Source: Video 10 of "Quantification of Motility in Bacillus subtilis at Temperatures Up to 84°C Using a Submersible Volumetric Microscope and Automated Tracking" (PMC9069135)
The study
The authors submerge a digital holographic microscope in heated water, film B. subtilis in a 1 mm deep chamber, and track particles with HELM, software that labels each track motile or non-motile.

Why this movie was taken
It is a control using cells killed by 30 min in boiling water, then washed and imaged at 84 °C. No fluorescent marker is used. The file path in the frame suggests median-subtracted amplitude reconstructions, maximum-projected through depth. Left panel: background-subtracted data with HELM tracks and track numbers overlaid, cyan for non-motile and magenta for motile. Right panel: Motion History Image, one summary picture of the whole recording, with each pixel coloured by the frame of its largest intensity change (colour bar, frames 1 to 262). Top: cyan and magenta traces against frame number, probably track counts per class (axis unlabelled), with a moving cursor. Stated rate 15 frames/s, so about 17 s. No scale bar; the full instrument field is 365 µm wide.

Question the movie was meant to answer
What movement do killed cells show at this temperature, and how does the software classify their tracks?

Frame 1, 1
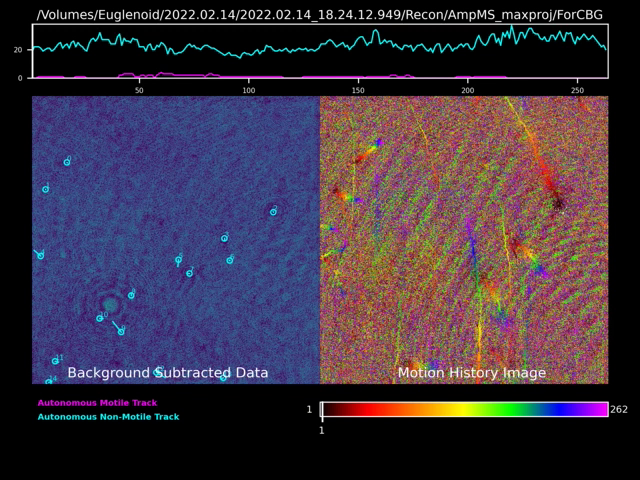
The particles here are Bacillus subtilis cells, or remnants of them, killed by boiling, so this control isolates what heat and fluid do to bodies with no working motor. A living cell is a rod a few micrometres long that swims by rotating helical flagella, driven mainly by protons, and in this species also by sodium ions, flowing in across an energised membrane (PMC7595845). Boiling should collapse those gradients and denature the motor proteins. Two passive movements remain: Brownian jitter, with a diffusion coefficient roughly three times larger in water at 84 °C than at room temperature, mostly because hot water is much less viscous, and carriage by flow, sinking or convection. The test is whether HELM mistakes either for swimming.

At the outset, all of the roughly fifteen marked particles are classed non-motile. They are faint and scattered, and a larger ringed body without a marker of its own is probably a clump, debris or an out-of-focus particle. The whole-recording summary already shows that some particles travel far: several leave short smears, others long, nearly straight streaks, too long for diffusion in 17 s and so probably drift. Their directions differ, perhaps because currents vary with depth. The count trace, if read correctly, shows about 15 to 37 non-motile tracks and a few motile calls, likely false positives.

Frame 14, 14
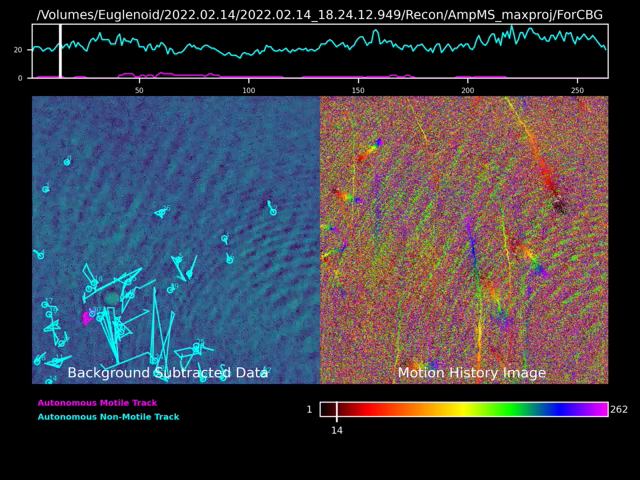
The dead bodies are still being carried passively, and nothing yet resembles swimming. The large ringed particle, probably a clump or an out-of-focus body, slides steadily one way by about 7 µm in 0.9 s (roughly 8 µm/s) if the panel spans the full field, as expected of drift. Particle 2 moves off along the start of the long streak in the summary image, which also points to flow.

The long zigzags around the ringed particle are almost certainly not real paths. They jump tens of micrometres between frames and return, whereas Brownian motion at 84 °C should shift a micrometre-sized body by under 1 µm per frame. HELM is probably linking noise, or fringes around that particle, into false tracks, so the track count overstates the cells present.

Beside it, one compact tangle is classed motile. Its darting back and forth without net progress suggests another linking error, a false positive rather than a surviving flagellar motor.

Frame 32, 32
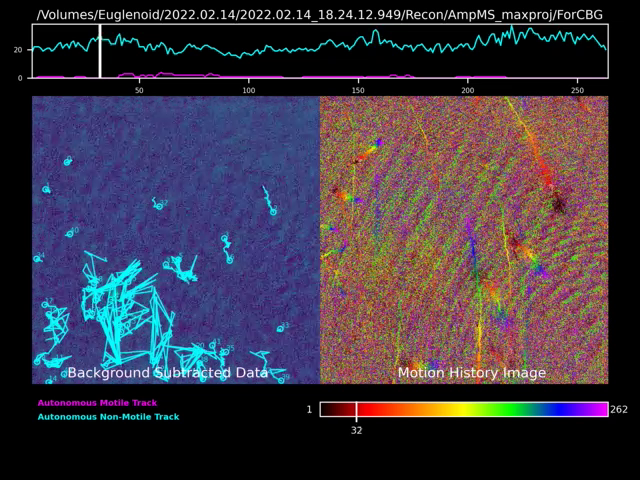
Flow is carrying the dead cells at different rates, and no swimming is evident. Particle 2 advances another 20 µm or so in 1.2 s, if the panel spans the full field, along a gently jittering, nearly straight path that matches the start of its streak in the summary image. That is roughly 17 µm/s, close to the 18.6 µm/s reported for *B. subtilis* swimming in liquid (PMC7298715), so speed alone cannot reveal a working flagellar motor. HELM still calls it non-motile.

Particles 0 and 1 have moved only about 5 µm from their starting points, each along the early end of its own time-ordered smear. Brownian motion alone could still account for that distance, but a slow drift is as likely. The ringed body, now partly hidden by tracks, appears to keep its earlier pace, near 8 µm/s. Such unequal movement probably reflects flow that varies with depth and place.

The lone motile tangle disappears without having travelled, supporting a linking error. The zigzags nearby keep retracing the same gaps, as expected of false links.

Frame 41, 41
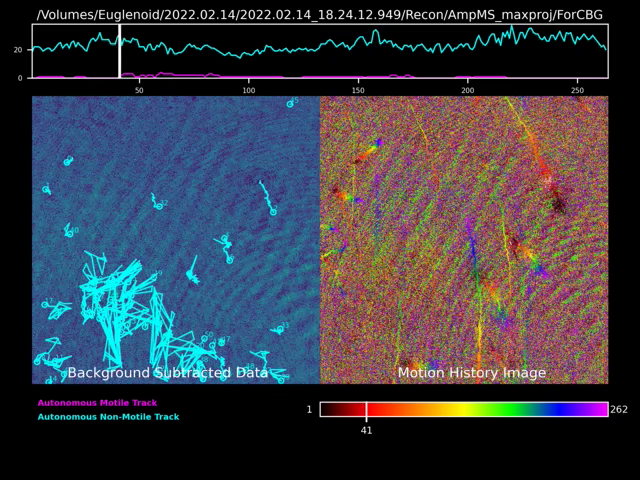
Convection or another current still carries particle 2, while most other marked bodies creep or stay near where they were first detected. Particle 2 gains about 8 µm in 0.6 s if the panel spans the full field, roughly 14 µm/s, and is now about 43 µm from its starting circle, still on the line of its long streak. A single dead cell this small should sink at well under 1 µm/s even in hot, thin water, so flow is the likelier cause, although a large clump could settle this fast if gravity lies in the image plane.

Particles 0 and 1 inch further along their smears, but track 40 gains a jump of roughly 10 µm, far beyond Brownian motion for one or two frames. Fringes spread across the field as it and several new tracks appear, so HELM may be detecting noise as cells. Other tangles shrink or lose branches, probably as unstable tracks end. No visible track is classed motile now, although the motile trace rises around this point.

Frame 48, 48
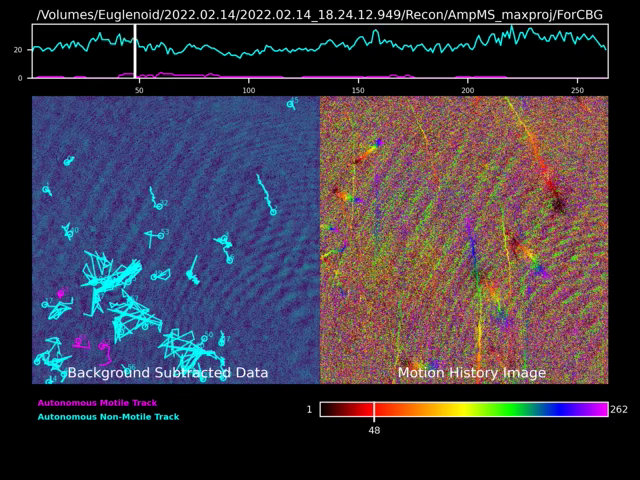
The dead cells still show only passive transport, even though HELM now calls three tracks motile. Particle 2 gains about 9 µm in 0.5 s if the panel spans the full field, roughly 20 µm/s, with a dark ringed body at its advancing end, so this track follows something real. Track 32 lengthens by about 7 µm in nearly the same direction. Parallel drift of separate bodies suggests a shared current, or settling of clumps, better than independent swimming.

The three motile calls lie near the unstable tangles. One leaps some 20 µm or more within about 0.13 s, implying over 150 µm/s, several times faster than *B. subtilis* swims in other work, then hooks aside, and another makes shorter jumps. Boiled motors should not power either, so these two are probably linking errors. The third has moved only a few micrometres, too little to tell a real body from noise. Meanwhile, particles 0 and 1 are now roughly 10 µm from their starting circles after 3 s, each along its own smear, so slow drift explains them better than Brownian motion alone. The tall zigzags vanish in abrupt steps as false tracks end.

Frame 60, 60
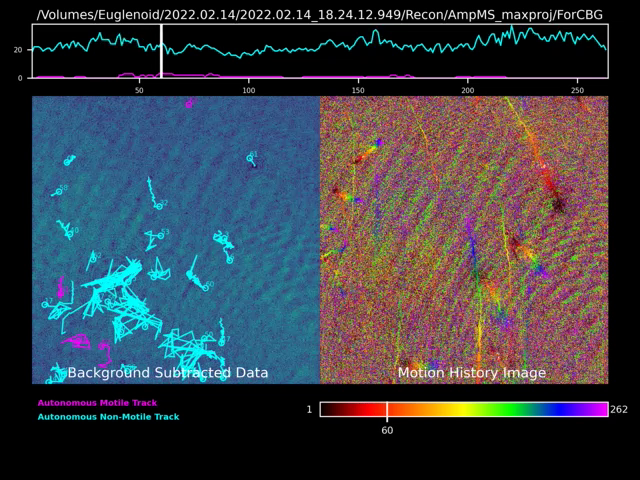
The current still carries the dead cells along while HELM's picture of them breaks up. The dark body behind track 2 moves on by about 10 µm in 0.8 s if the panel spans the full field, roughly 13 µm/s, yet track 2 stops growing and ends. A new non-motile track, 61, starts beside the same body, so HELM probably lost it and counted it twice. Track 32 gains a similar distance in nearly the same direction, which strengthens the case for shared flow, though settling clumps remain possible.

One of the three motile-classed tracks now advances steadily by about 15 µm (19 µm/s) along that shared heading, so it probably follows a dead body in the flow that HELM misreads as a swimmer. About 13 µm beside it, the end of track 17 advances in step and is classed non-motile, either a second drifting body or the same one counted twice. The other two motile calls thicken in place or barely change, and a fourth appears far away with too little path to judge; false links remain likelier for these than working flagella. Particle 0 creeps on, now roughly 12 µm from its start, and track 1 ends beside the new track 58.

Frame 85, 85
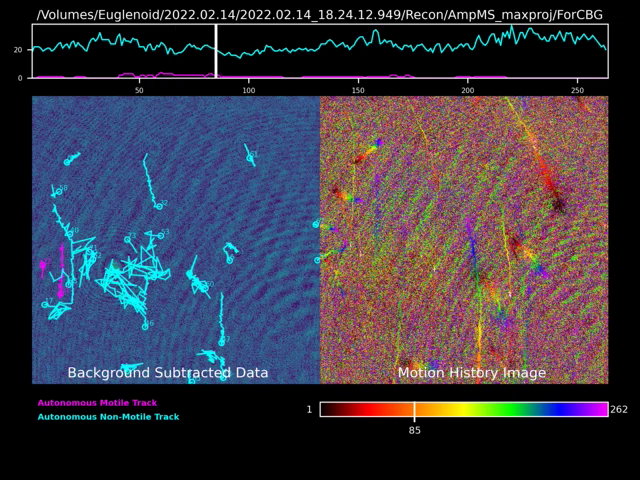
Several dead cells, or clumps of them, are now moving in parallel, the strongest sign so far that one current carries them. Over 1.7 s, track 61, track 32 and a straight track beside the lower tangles each gain about 30 µm if the panel spans the full field, or 18–20 µm/s in nearly the same direction. Settling clumps of different sizes should fall at different speeds, and swimmers should head in different directions, so convection probably dominates.

The motile-classed streak advances by a further 40 µm or so along this same direction, with sideways jitter, which confirms that HELM mistakes some passive drift for swimming. Track 17, running beside it, keeps the same pace and a non-motile label until it merges with the zigzags, and track 40 extends roughly the same way. The other three motile calls end and a new one appears, barely travelling. Zigzags persist beside the ringed body, consistent with fringes feeding false links.

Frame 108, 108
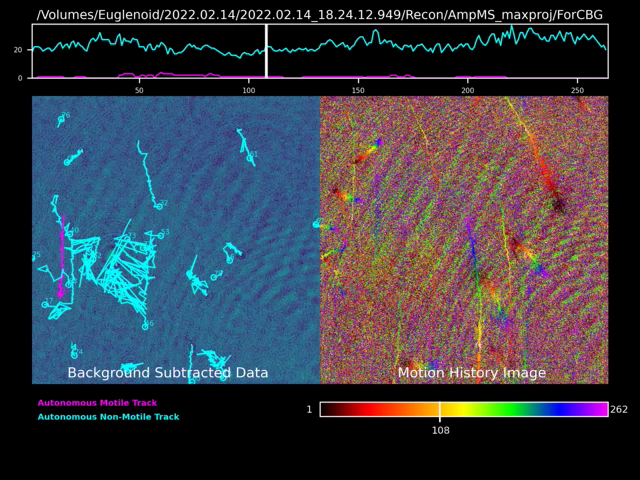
The current still carries separate dead bodies in nearly the same direction, but at unequal speeds. Over 1.5 s, tracks 32 and 61 each gain about 20 µm if the panel spans the full field (roughly 13 µm/s), with brief sideways hooks. The motile-classed streak gains about 37 µm (24 µm/s), and a straight track entering at the field's lower edge about 45 µm (nearly 30 µm/s). Convection probably varies with depth. HELM calls that fastest track non-motile, so speed alone does not set its verdict. The straight track beside the lower tangles ends, just as track 78 starts a little ahead of it, perhaps the same dead cell picked up again.

A second group of bodies drifts much more slowly. Particle 0's compact path now reaches about 25 µm from its start, beyond the several micrometres Brownian motion predicts over 7 s, and its summary smear advances steadily with time. Another creeps in a different direction, perhaps in a slower layer near the glass.

Zigzags beside the ringed body thicken into repeated strokes, consistent with false links.

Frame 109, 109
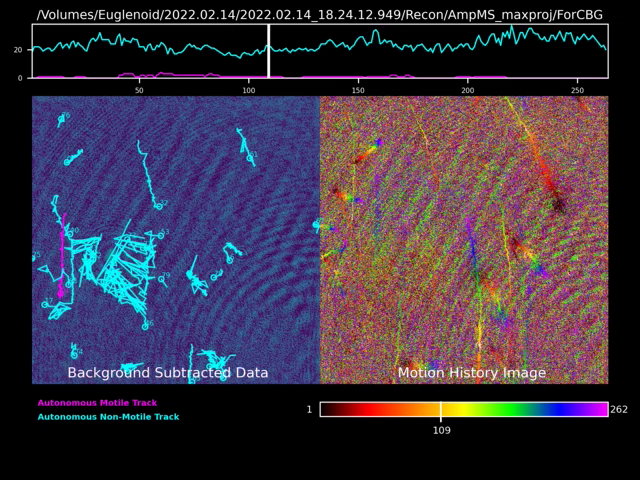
The dead cells do almost nothing visible in this one frame. That is expected of passive bodies: in 0.07 s the current should carry them only 1–2 µm, and Brownian motion should add less than that. Tracks 32 and 61 hardly change, the motile-classed streak edges forward by a few micrometres at most, and a faint ringed body still sits at the advancing end of one slow drifter.

What changes abruptly is the optical background. Arced fringes sharpen across the whole field at once, so this cannot be cells moving; vibration or refractive-index fluctuations in the hot water could cause it. Track 79 appears in the same frame, beside the tangles, already about 12 µm long if the panel spans the full field. If that is a single-frame link, it implies about 180 µm/s, and it points roughly against the shared drift. It is therefore probably linked noise, though HELM correctly avoids calling it motile.

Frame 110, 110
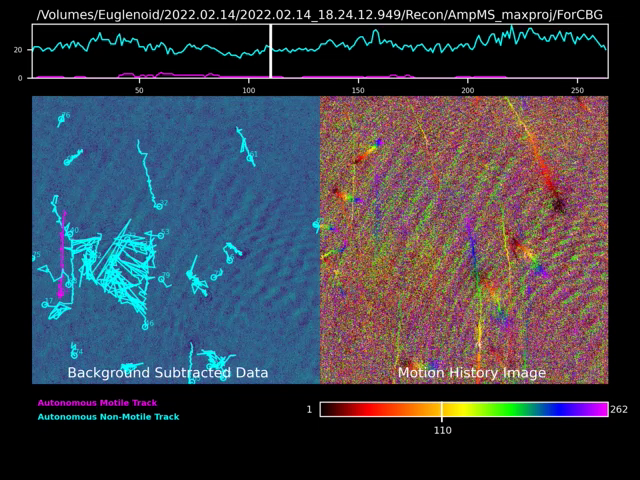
The dead cells barely move in this 0.07 s, as unpowered bodies should, but the fading of the whole-field fringes lets some of them show. Dark ringed bodies now stand out at the advancing ends of two slow drifters, including the compact path beside the tangles, so both tracks follow real particles. Their paths lead roughly opposite to tracks 32 and 61, which could be the return flow of a convection cell in the closed chamber; settling alone would not easily produce it. Not every slow body reverses, however: particle 0 creeps obliquely with the fast current, so layers flowing in several directions are as plausible as one simple loop, and the depths are unknown.

Track 79 gains about 6 µm and turns sharply. That is close to 90 µm/s, well beyond Brownian motion or the neighbouring drift, with no distinct body at its tip, so linked noise remains likely. The zigzags also add a stroke tens of micrometres long. The one motile-classed streak barely advances and keeps its label, so HELM's misreading of drift persists.

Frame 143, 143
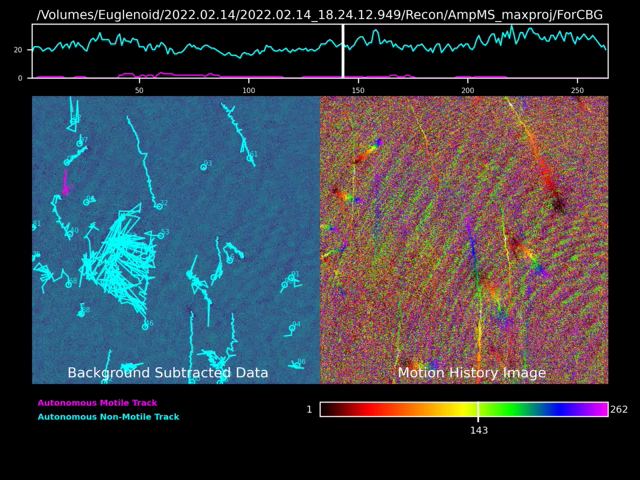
The shared current still carries the dead cells, and more of them now show it at once. Over 2.2 s, tracks 32 and 61 and a straight track from the lower edge each gain about 33–40 µm if the panel spans the full field (15–18 µm/s). Track 78, beside the slow drifters, grows about 40 µm the same way. Its thin streak in the summary image continues that of the track that ended beside the lower tangles, so it is probably the same dead cell counted again.

The motile-classed streak ends, then a new motile track starts just ahead of its tip, about where the same body would be after drifting on at 20-odd µm/s. It lengthens at a similar rate, so HELM probably lost one dead particle and misclassified it twice.

One slow drifter's track gains a straight spike of about 35 µm within a single frame and then stops growing. That implies some 500 µm/s, so it is almost certainly a false link. The zigzag fan keeps thickening, while the tangles beside it end.

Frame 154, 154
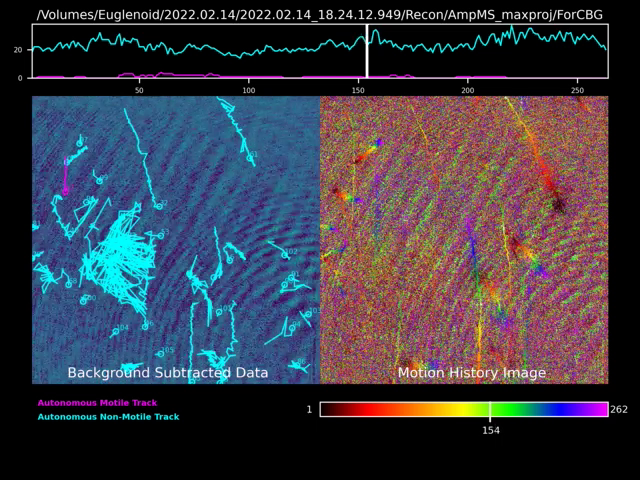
The dead cells keep riding the shared current, at about the same pace as before. Over 0.7 s, track 32, the two straight tracks rising from the lower edge and the path beside the slow drifters each gain about 11–15 µm if the panel spans the full field (15–20 µm/s), nearly in parallel. The lone motile-classed track advances about 16 µm (22 µm/s) the same way. It barely differs from its non-motile neighbours in speed or heading, so its label most likely reflects how HELM weighs path shape or speed near a threshold, not a surviving motor.

Meanwhile, the false tracks multiply. The whole-field fringes strengthen, fade and return, and tracks 99 to 105 appear, most with little path. One track beside the zigzag fan had stayed compact, then throws out strokes of tens of micrometres within a few frames, too fast for diffusion or this flow. The rise in the non-motile count here therefore probably reflects linked noise more than newly arriving cells.

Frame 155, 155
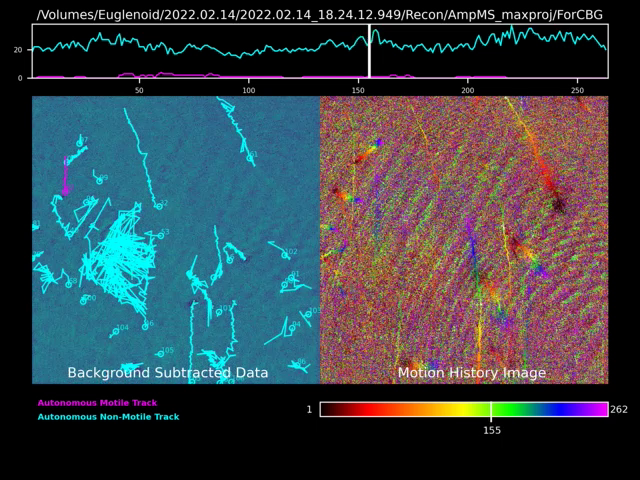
The dead cells barely move in this 0.07 s, as expected of unpowered bodies: the shared current should carry them only 1–2 µm, and the parallel tracks gain no more than that. What changes is their visibility. The whole-field fringes almost vanish within one frame, far too fast and too widespread for cells, so this is an optical disturbance clearing.

With the fringes gone, a dark body shows at the advancing end of one straight track from the lower edge, so that drifting track very likely follows a real cell or clump. Another dark body sits at the tip of a slow drifter heading nearly the opposite way, which keeps a convection cell, or layers flowing in different directions, plausible.

By contrast, no distinct body stands out at tracks 101, 104 or 105, which fits linked noise, although a faint cell could be missed. The lone motile-classed track barely changes and keeps its doubtful label.

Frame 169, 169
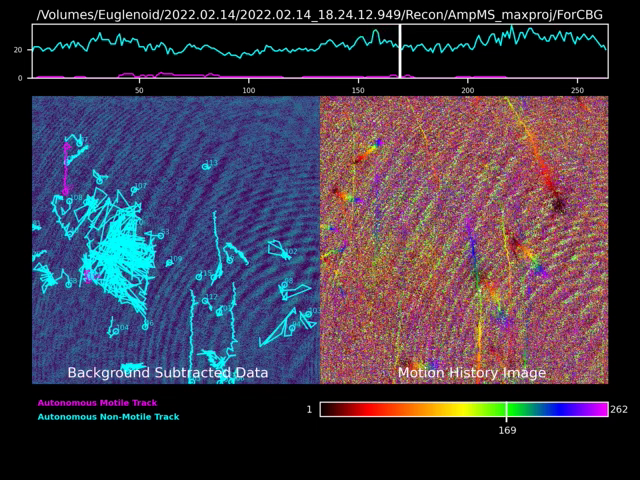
The shared current still carries the dead cells at much the same pace. Over 0.9 s, the two straight tracks from the lower edge, the path beside the slow drifters and the long motile-classed track gain about 15–23 µm if the panel spans the full field (16–25 µm/s), nearly in parallel. The motile-classed body is neither fastest nor differently headed, so a working motor remains unlikely.

Tracks 61 and 32 end at or near the field's edge, probably because the flow carries those bodies out of view. The slow drifter whose track had spiked also loses its track, and track 112 starts close by, perhaps HELM finding the same dead cell again.

A second motile call appears beside the zigzag fan, jittering within a small patch as fringes wax and wane, which suggests linked noise. Tracks 109 and 113 barely travel; they could be noise or stuck cells, while track 102 doubles back in a sharp triangle unlike drift.

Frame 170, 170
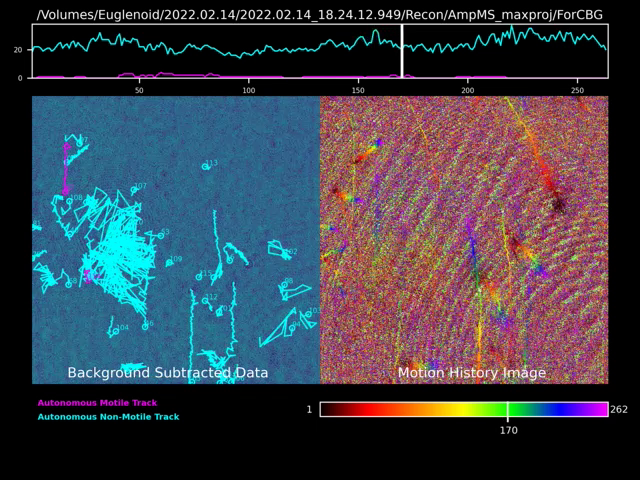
The dead cells again barely move in this 0.07 s, as unpowered bodies should: the parallel drifting tracks gain no more than the 1–2 µm the shared current would supply. As at clock 155, the whole-field fringes vanish within one frame, so an optical disturbance clears and real bodies become easier to see.

A dark ringed body now shows at the advancing end of the slow drifter beside the central straight track, and a darker patch marks the tip of one straight track from the lower edge. Both paths therefore probably follow real cells or clumps, and their differing headings still fit layered or circulating flow. Tracks 109 and 113 show no distinct body, so linked noise remains possible, although a faint cell could be missed.

Both motile-classed tracks keep their labels without appreciable travel, so HELM's verdict rests on earlier path history. Nothing here suggests a surviving flagellar motor.

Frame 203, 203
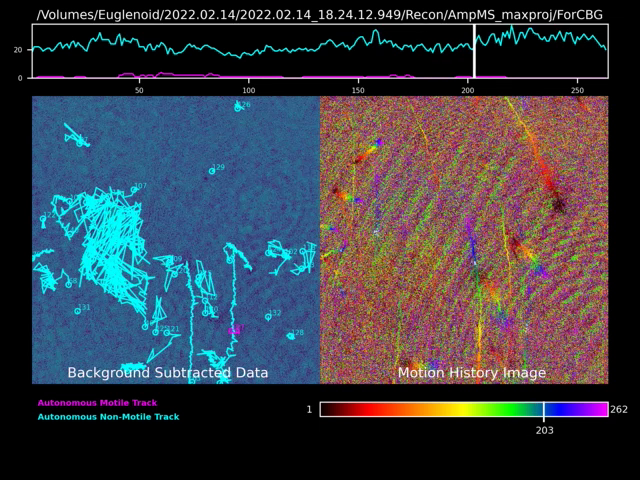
The same current keeps carrying the dead cells, and the pace stays steady. Over 2.2 s, the two straight tracks from the lower edge gain roughly 36 and 48 µm if the panel spans the full field (about 16 and 21 µm/s). The central path advances near 20 µm/s, then its track ends, perhaps because that body left focus or HELM lost it. A dark body still leads one straight track, while the neighbouring slow drifter creeps several micrometres roughly the opposite way, so layered or circulating flow remains likely.

The long motile streak ends within the first third of a second and the jittering motile patch soon after, so neither behaves like a sustained swimmer. A new motile call then appears beside a straight drift track, still confined to a small patch and too short-lived to tell jitter, noise and drift apart.

As fringes strengthen, tracks 109, 115, 121 and 125 throw out sharp spikes, probably false links. Track 130 starts near the end of 112, possibly the same dead cell recounted.

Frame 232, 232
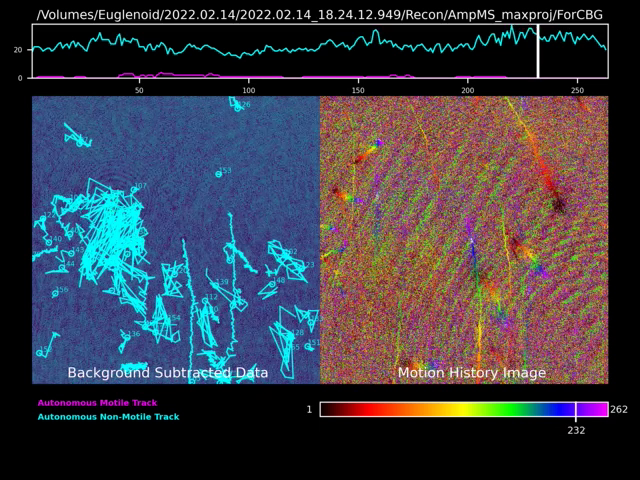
The shared current carries the dead cells on at its usual pace, and HELM's last motile call ends. Over 1.9 s, the two straight tracks gain about 28 and 40 µm if the panel spans the full field (15 and 21 µm/s), while the slow drifter between and beside them creeps only a few micrometres the opposite way.

The motile-classed patch now lengthens by about 20 µm in 0.9 s along the same heading, so it is probably another drifting dead body misread as a swimmer. It is gone soon afterward, and the motile trace then stays at zero.

Meanwhile, the non-motile count peaks, largely through suspect links. Track 128, compact until now, throws out strokes of some 50 µm, and track 139 leaps across a drift path; neither resembles diffusion or this flow. The zigzag fan thins at its lower end as false tracks expire.

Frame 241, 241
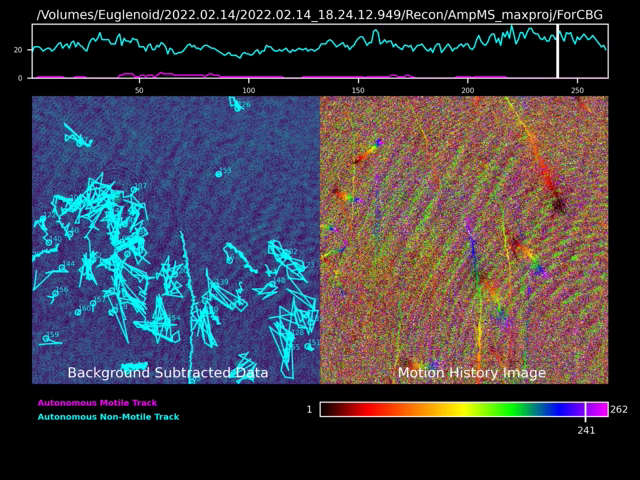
The dead cells still ride the same current, and none is now classed motile. Over 0.6 s the body leading the central straight track, visible as a dark spot at its tip, advances about 11 µm if the panel spans the full field (near 19 µm/s), in step with the matching streak in the summary image. The nearby slow drifter barely gains, as expected at its pace, and its tip sits at the late end of its own smear, so that smear records real passive transport.

The other straight track vanishes mid-field in the first 0.2 s, so that body probably left focus or HELM lost it; the flow need not have stopped.

The densest zigzags beside the ringed body disappear in one step, exposing the smaller tangles beneath. Whole cells cannot leave that fast, which strengthens the case for false links. Whole-field fringes rise and fade while tracks 157 to 160 appear, all with short paths that could be linked noise.

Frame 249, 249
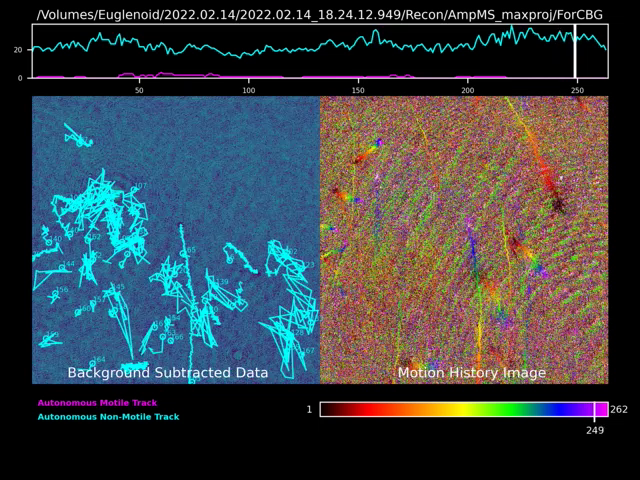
The dead cells still ride the same current, with no motile calls. Over 0.5 s the dark body leading the central track advances about 9 µm if the panel spans the full field (roughly 17 µm/s), its usual pace. The slow drifter beside it barely moves, and a dark body shows again at its tip as the fringes fade.

Near the lower edge, the end of a tangled track uncovers a faint rounded body with no clear track of its own. It seems to shift several micrometres in the shared direction, probably another cell or clump riding the flow, so HELM may miss real particles while following noise.

The tangle at 154 collapses within two frames, leaving short tracks 161, 163 and 166, while 145 throws out a long stroke; both resemble false links. Track 165 starts about 35 µm behind the leading body, so it is not a recount of that cell, and may be noise or a follower.

